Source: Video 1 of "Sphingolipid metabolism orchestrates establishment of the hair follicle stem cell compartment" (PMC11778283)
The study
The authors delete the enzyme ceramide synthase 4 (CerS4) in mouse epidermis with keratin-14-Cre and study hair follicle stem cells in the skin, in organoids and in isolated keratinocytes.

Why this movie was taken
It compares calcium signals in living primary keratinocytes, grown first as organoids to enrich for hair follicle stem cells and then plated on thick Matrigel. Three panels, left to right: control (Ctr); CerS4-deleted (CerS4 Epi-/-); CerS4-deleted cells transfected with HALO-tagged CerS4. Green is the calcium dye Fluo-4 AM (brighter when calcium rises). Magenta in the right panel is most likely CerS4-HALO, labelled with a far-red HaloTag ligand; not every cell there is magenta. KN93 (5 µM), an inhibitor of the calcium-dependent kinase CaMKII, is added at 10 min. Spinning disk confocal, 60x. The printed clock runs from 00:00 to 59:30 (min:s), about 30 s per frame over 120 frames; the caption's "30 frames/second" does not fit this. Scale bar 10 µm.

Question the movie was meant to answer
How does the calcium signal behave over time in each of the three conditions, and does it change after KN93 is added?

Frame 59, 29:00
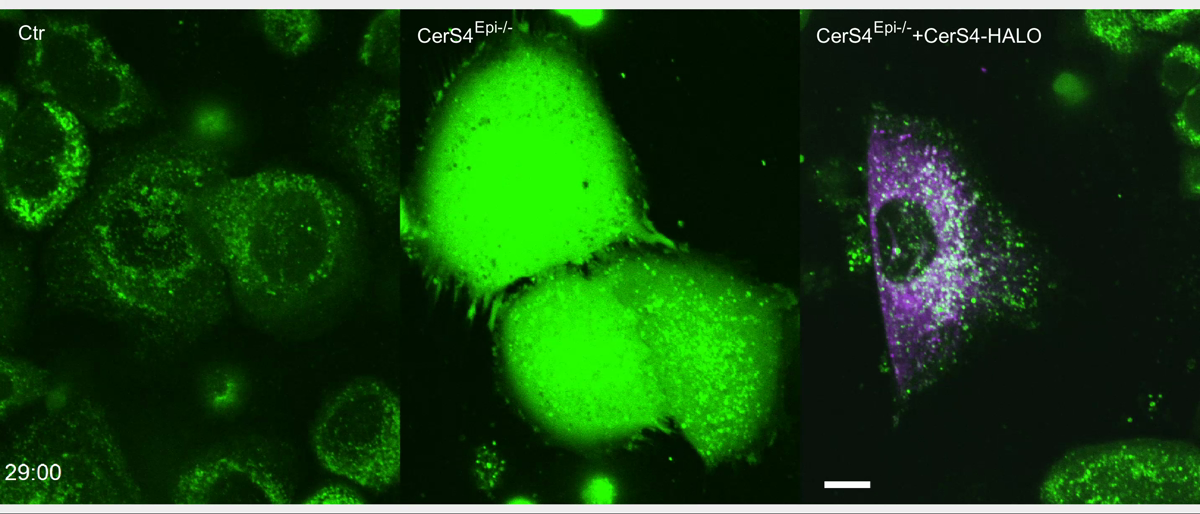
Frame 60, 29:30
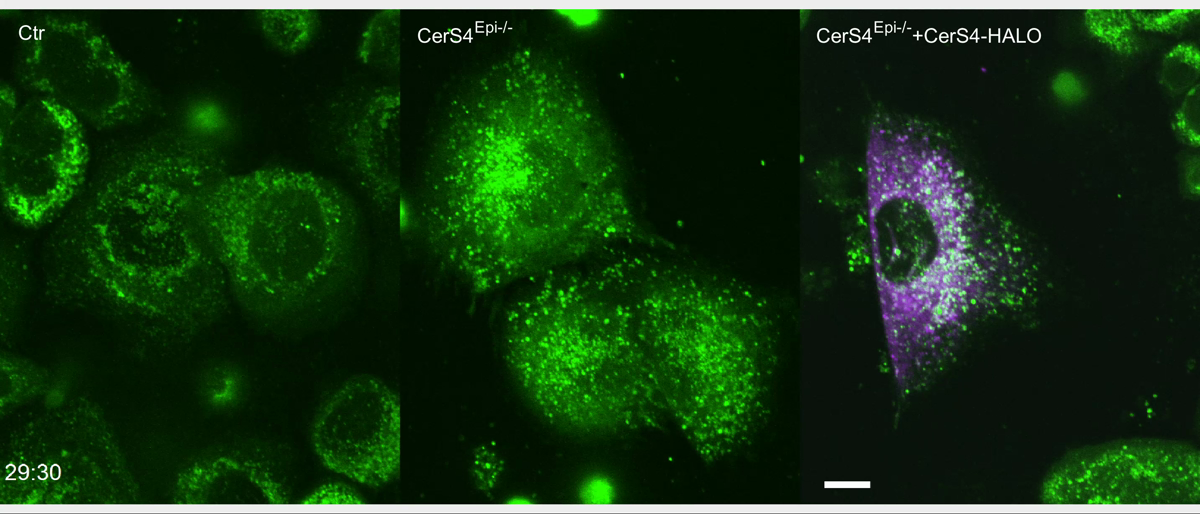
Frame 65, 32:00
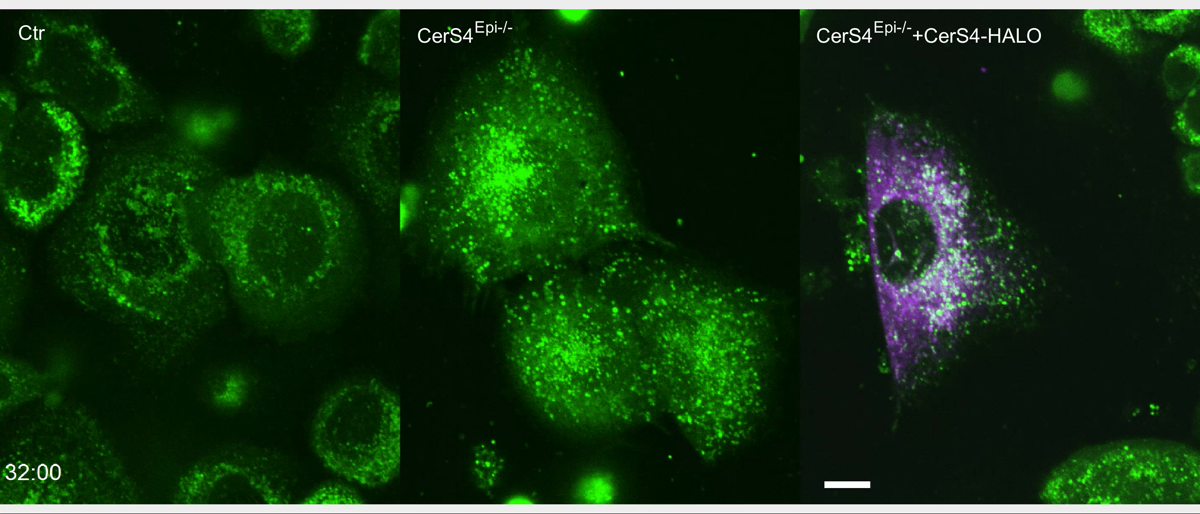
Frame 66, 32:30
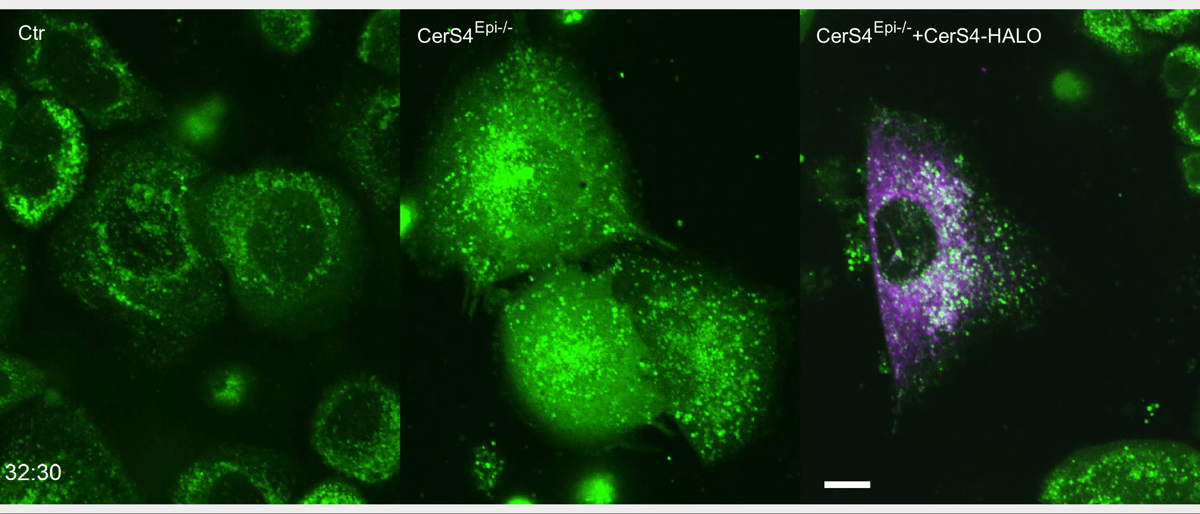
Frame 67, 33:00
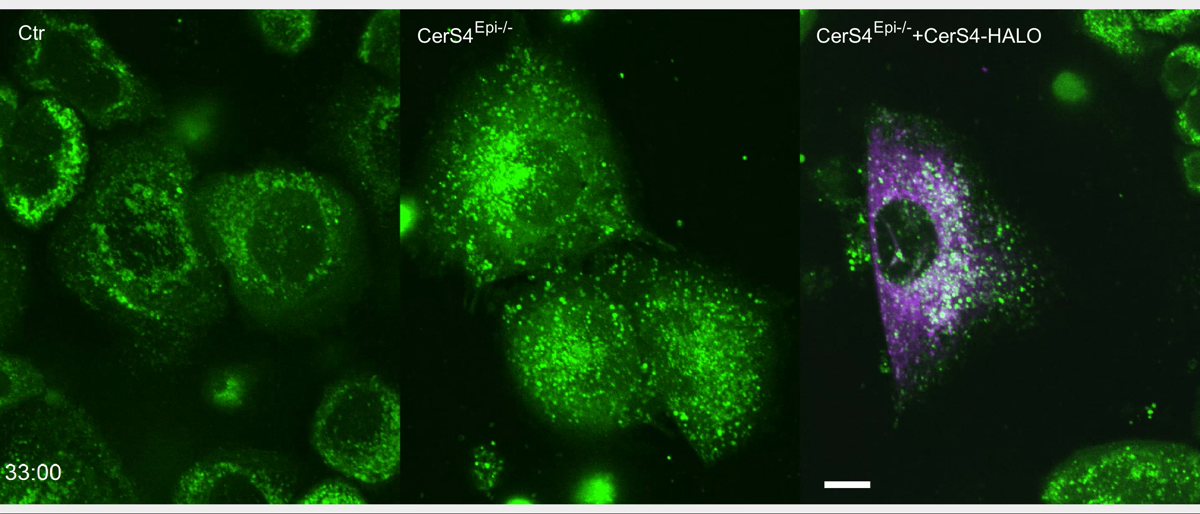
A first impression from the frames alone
Upper cell enters a lasting new state after its saturating surge. Frames: before 29:00 a diffuse glow largely hides the nuclear area. From 29:30 to the end the nuclear area is a distinct dimmer disc, and the neighbouring puncta cluster becomes denser, brighter and near saturation. Inference: the surge may have reset the cell by moving calcium into organelles, redistributing organelles toward the centrosomal region, or changing where the dye sits. A brief transient would then leave a trace lasting at least 30 min. A shift in height or focus of the cell could produce the same disc, and the slow signal climb began before the surge.

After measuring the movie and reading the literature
Nucleus-like disc predates the surge, then fades
After one very bright calcium surge, one skin cell lacking CerS4 glowed about a fifth less in its nucleus-like area for roughly 15 minutes, but the dim disc was already emerging before the surge and the bright grains simply kept brightening, so there is no sign of a lasting new state.

This rests on one cell and one saturating surge, and the tests that would settle cause (z-stack, nuclear marker, ratiometric dye) cannot be run on this movie.

The first reader saw the upper CerS4-deleted cell gain a distinct dim disc and a denser, brighter cluster of grains after 29:00, and asked whether the surge had reset the cell. The change between frames 58 and 60 is real. A lasting new state is not supported.

The disc was already there. It is visible at frames 35-52, veiled by a rise of diffuse signal at 54-58, and clear at frame 60. Disc-to-rim contrast climbs from -0.068 at the start to 0.027 at frames 51-54, reaches 0.063 after the surge, stays raised for about 20 min, and is 0.022 at the end. With five placements of the disc, contrast returns to within 0.01 of its pre-surge value in four. An extra step beyond the trend is rare among event-free windows in two placements, borderline in one and ordinary in two. The first reader's refuting condition, contrast building before 29:00, is largely but not wholly met.

The cluster has no upward step: its brightness rises from frame 1 at similar slopes before and after, and the display clips its late values. The grain pattern is preserved across the surge, ranking 13 of 116 frame pairs. Against my reading, grain coverage and relative sharpness do step up slightly; falling haze could do this, but I did not separate the two.

What the surge leaves is a dip. Diffuse signal in the disc falls to 0.80-0.82 of its earlier level in three of three regions, against 1.07-1.21 in 55 event-free windows; measured against the extrapolated trend it is weaker, 0.84-0.93. It recovers by about 45-46 min and then exceeds the earlier level. A weaker dip follows frames 21-22 in this cell and the lower-left one. After later events the lower-left, lower-right and rescue cells are inconsistent, so no rule for CerS4-deleted cells follows.

Seen: veil, dip, recovery, slow drift. Untested: cause. Calcium pumping, cell height and dye loss remain open; a stage focus jump is unlikely because a fixed particle keeps its width and brightness.

The paper plots per-cell tracks and flash counts in Figure 5G and mentions none of this; Figures 4, S3 and S4 hold no calcium imaging. The nearest paper opened, PMC5919969, describes keratinocyte transients without such a dip in the passages read. Nothing new is established.

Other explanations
Lasting reset or organelle redistribution caused by the surge (about 5%). For: steps in coverage and sharpness, contrast raised for about 20 min. Against: contrast returns in 4 of 5 placements, the cluster has no upward step, the puncta pattern is kept across the surge.
Change of cell height or shape (about 25% as main cause of the dip; overlaps the best explanation). For: thresholded area falls about 5%. Against: a dimmer edge also shrinks that area. Needs a z-stack; cannot be run here.
Lower resting calcium through pumps activated by the surge (about 30% as main cause of the dip). For: smaller dip after frames 21-22. Against: inconsistent after frame 66 and in other cells. Needs a ratiometric dye.
Dye loss or bleaching (about 15%). For: lower just after. Against: later recovery. The panel background sits at the display floor (16), so it cannot test bleaching.
Stage focus jump (about 5%). Against: fixed particle unchanged in width and brightness; the particle may be at another height than the cell.
Display scaling: clips the late cluster values; disc and rim are unsaturated outside frame 59.

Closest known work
PMC5919969 (opened at passages), the nearest: transient calcium rises in single mouse epidermal keratinocytes in vivo, with a warning that missing nuclear signal can reflect sensor distribution. Differs: protein sensor, cornification; no lasting dip in passages read.
PMC10140546 (opened at passages): spontaneous spikes in mouse basal epidermal cells, normalised to each cell's minimum; no dip in passages read.
PMC2835761 (opened at passages): fluo-4 can itself cause calcium spikes in neurons; BAPTA dyes leak and photodegrade.
PMC6255812, PMC8835232 (abstract openings only): plasma-membrane calcium pumps and calmodulin activation. Undershoot after a calcium rise through lasting pump activation is recalled, not retrieved: a lead only.
Left as new: nothing established beyond one unexplained dip in one cell.

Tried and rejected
Nucleus/far-periphery ratio: 1.8 to 1.35 before the surge, about 1.2 after; the ring reached the thin edge, so the adjacent rim was used.
Earlier contrast definition: step 0.031, 13% of null windows as large; re-tested in a check.
My first draft said the lower-left cell did not dip after frame 59, from one region; five regions give a mixed answer, so that claim was dropped.
My first draft used flat panel background against bleaching; it is at the display floor, so withdrawn.
Thresholded area and sharpness: both confounded by haze. Control-cell contrast: fixed regions did not follow the moving cell.

